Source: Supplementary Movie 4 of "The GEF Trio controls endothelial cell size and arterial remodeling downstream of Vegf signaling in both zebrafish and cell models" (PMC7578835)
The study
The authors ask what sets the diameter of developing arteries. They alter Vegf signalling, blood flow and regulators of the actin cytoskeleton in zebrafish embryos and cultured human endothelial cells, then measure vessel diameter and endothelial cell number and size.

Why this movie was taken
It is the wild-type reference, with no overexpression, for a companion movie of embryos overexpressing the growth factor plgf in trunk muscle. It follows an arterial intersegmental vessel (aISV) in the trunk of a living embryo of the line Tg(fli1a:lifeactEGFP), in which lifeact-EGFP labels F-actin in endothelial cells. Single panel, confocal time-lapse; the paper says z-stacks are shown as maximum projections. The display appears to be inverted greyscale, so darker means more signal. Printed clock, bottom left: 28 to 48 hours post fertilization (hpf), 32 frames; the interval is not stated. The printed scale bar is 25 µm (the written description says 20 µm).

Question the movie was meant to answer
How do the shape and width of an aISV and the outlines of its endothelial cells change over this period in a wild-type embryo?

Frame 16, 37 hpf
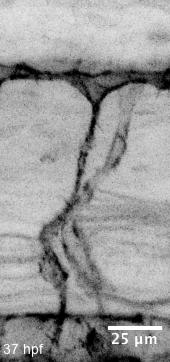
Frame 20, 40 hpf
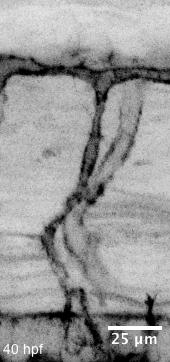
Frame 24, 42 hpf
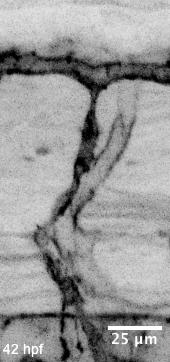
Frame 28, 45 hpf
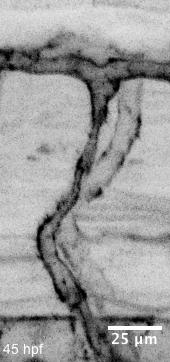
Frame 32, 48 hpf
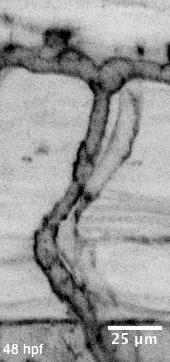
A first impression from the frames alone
The vessel shown as an arterial reference appears to swap its aortic root for a secondary sprout. A new F-actin-rich sprout rises beside the base from about 38-39 hpf. Sprout and original root form an inverted Y at 41 hpf. The straight root then frays into thin strands (41-42 hpf), leaves fragments on the aorta, and cannot be followed after about 44 hpf. The tube continues into an oblique trunk along the sprout's course. In other zebrafish work this is how an intersegmental vessel becomes venous (PMC6737902). If so, a movie used as the wild-type arterial baseline shows a vessel changing identity, and its late width may reflect venous connection. Venous fate is inferred; projection could hide a remaining aortic root.

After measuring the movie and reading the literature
Reference artery probably becomes a vein during filming
In this one zebrafish movie (1 of 1 vessel followed) a vessel labelled as an artery appears to trade its root on the aorta for a new sprout running past the aorta, the well-described route by which a trunk artery becomes a vein, although blood flow and vessel identity were not recorded.

Venous fate cannot be tested here: the movie has no flow, no arterial or venous marker, no single planes, and no view of the cardinal vein. What can be tested is the change of root, in 1 vessel of 1 movie.

Trunk vessels of the zebrafish first sprout from the aorta as arteries. Later, sprouts from the cardinal vein join them, and about half lose the aortic root and become veins (PMC6737902).

The first reader's observation holds. Until 37 hpf the central vessel meets the aortic roof by one narrow root. At 38 hpf (frame 17) a separate actin-rich strand rises beside it. Two limbs are separable in 6 of 6 frames from 39 to 42 hpf, and one broad oblique limb remains in 6 of 6 frames from 27 on. Old-root contrast falls from about 113 to 17-41 while the new course rises to 58-105; below the roof the old-root signal drops to control level. The tube crosses the visible aorta and leaves the frame.

Some measurements go the other way. A tight window reads zero at frame 13 although the root is there, because it had shifted. Old-root signal stays slightly above empty controls in 5 of 6 late frames. At frame 28 a strand hangs from the roof touching the new tube, and at frame 30 the roof is thickened nearby. A small surviving aortic link is therefore the main rival, at about 12%. The base widths could not be measured cleanly.

Conversion to a vein remains the best explanation, at about 82%. A slid root fits less well because both limbs coexist, and in a lasting artery the sprout, not the root, should detach.

In the companion plgf movie the base looks attached to the aorta at 48 hpf, with a sprout beside it. My root measure failed there, so this comparison is by eye. An oblique strand is present there too and is not diagnostic alone.

The source paper labels Movie 4 as an artery; in what I read I found no mention of the change. It reports about equal arteries and veins at 48 hpf. The wild-type vessel in Fig. 4d looks like a different one, so nothing shows that plotted areas or diameters are affected. The idea that late width reflects venous connection is untested, and published diameters differ by about 1 µm.

The biology is known, including lifeact imaging with identity assigned from 44 hpf (PMC8918813). Only a modest caveat about one clip's label is left. The z-stack, or flow at 48 hpf, would settle it.

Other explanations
1. A thin or out-of-plane aortic link survives, so the vessel is still a three-way shunt at 48 hpf (about 12%). For: projection, frame 28 strand and frame 30 roof thickening. Against: single limb above the roof in 6 of 6 late frames, though a link at the tube's left edge would be hidden.
2. The arterial root slides sideways into the near side of the aorta, with no venous link (about 4%). For: the root does shift (x 60-69 at frame 10, 67-75 at frame 13); Movie 5 has an oblique strand below the roof while its root stays. Against: two limbs coexist for 6 frames, and the new one arises separately.
3. A transient contact in a vessel that stays arterial (about 1%). PMC6737902 finds these in at least 77.5% of future arteries, but there the sprout detaches; here it is the root that fades.
4. The fainter contralateral vessel overlies the base (about 1%). It runs separately to the right.
5. Drift, focus or repeated frames: not supported as the cause, but drift of the root can fool a fixed window.

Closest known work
Nearest: PMC6737902 (opened): same sequence of sprout fusion, three-way connection and regression of the aortic limb, with arterial label; differs in reporter only.
PMC8918813 (opened): lifeact-GFP plus nuclear live imaging from 26 hpf, identity assigned backwards from 44 hpf, with diameters for both vessel types.
PMC6294260 (opened): venous sprout joins an arterial vessel, then venous cells displace arterial ones, with flow and markers.
PMC3795766 (opened): Y-shaped branch, then detachment of one limb, in the eye.
Left as new: only that this clip's artery label is doubtful by its end.

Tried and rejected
Threshold widths merged the vessel with its neighbour and jumped between frames; no width claim is made. The same root measure failed in Movie 5: the roof finder was unreliable, with base contrast swinging from -1 to 141 and sometimes no higher than control (the earlier span measure also broke). So persistence of the plgf base rests on images alone, and the measure has no independent positive control outside Movie 4. The motion map of Movie 1 and views of Movie 2 did not resolve roots. Oblique lines below the aortic roof lie near both labelled vessel types in Movie 1, so an oblique line alone does not mark a vein.

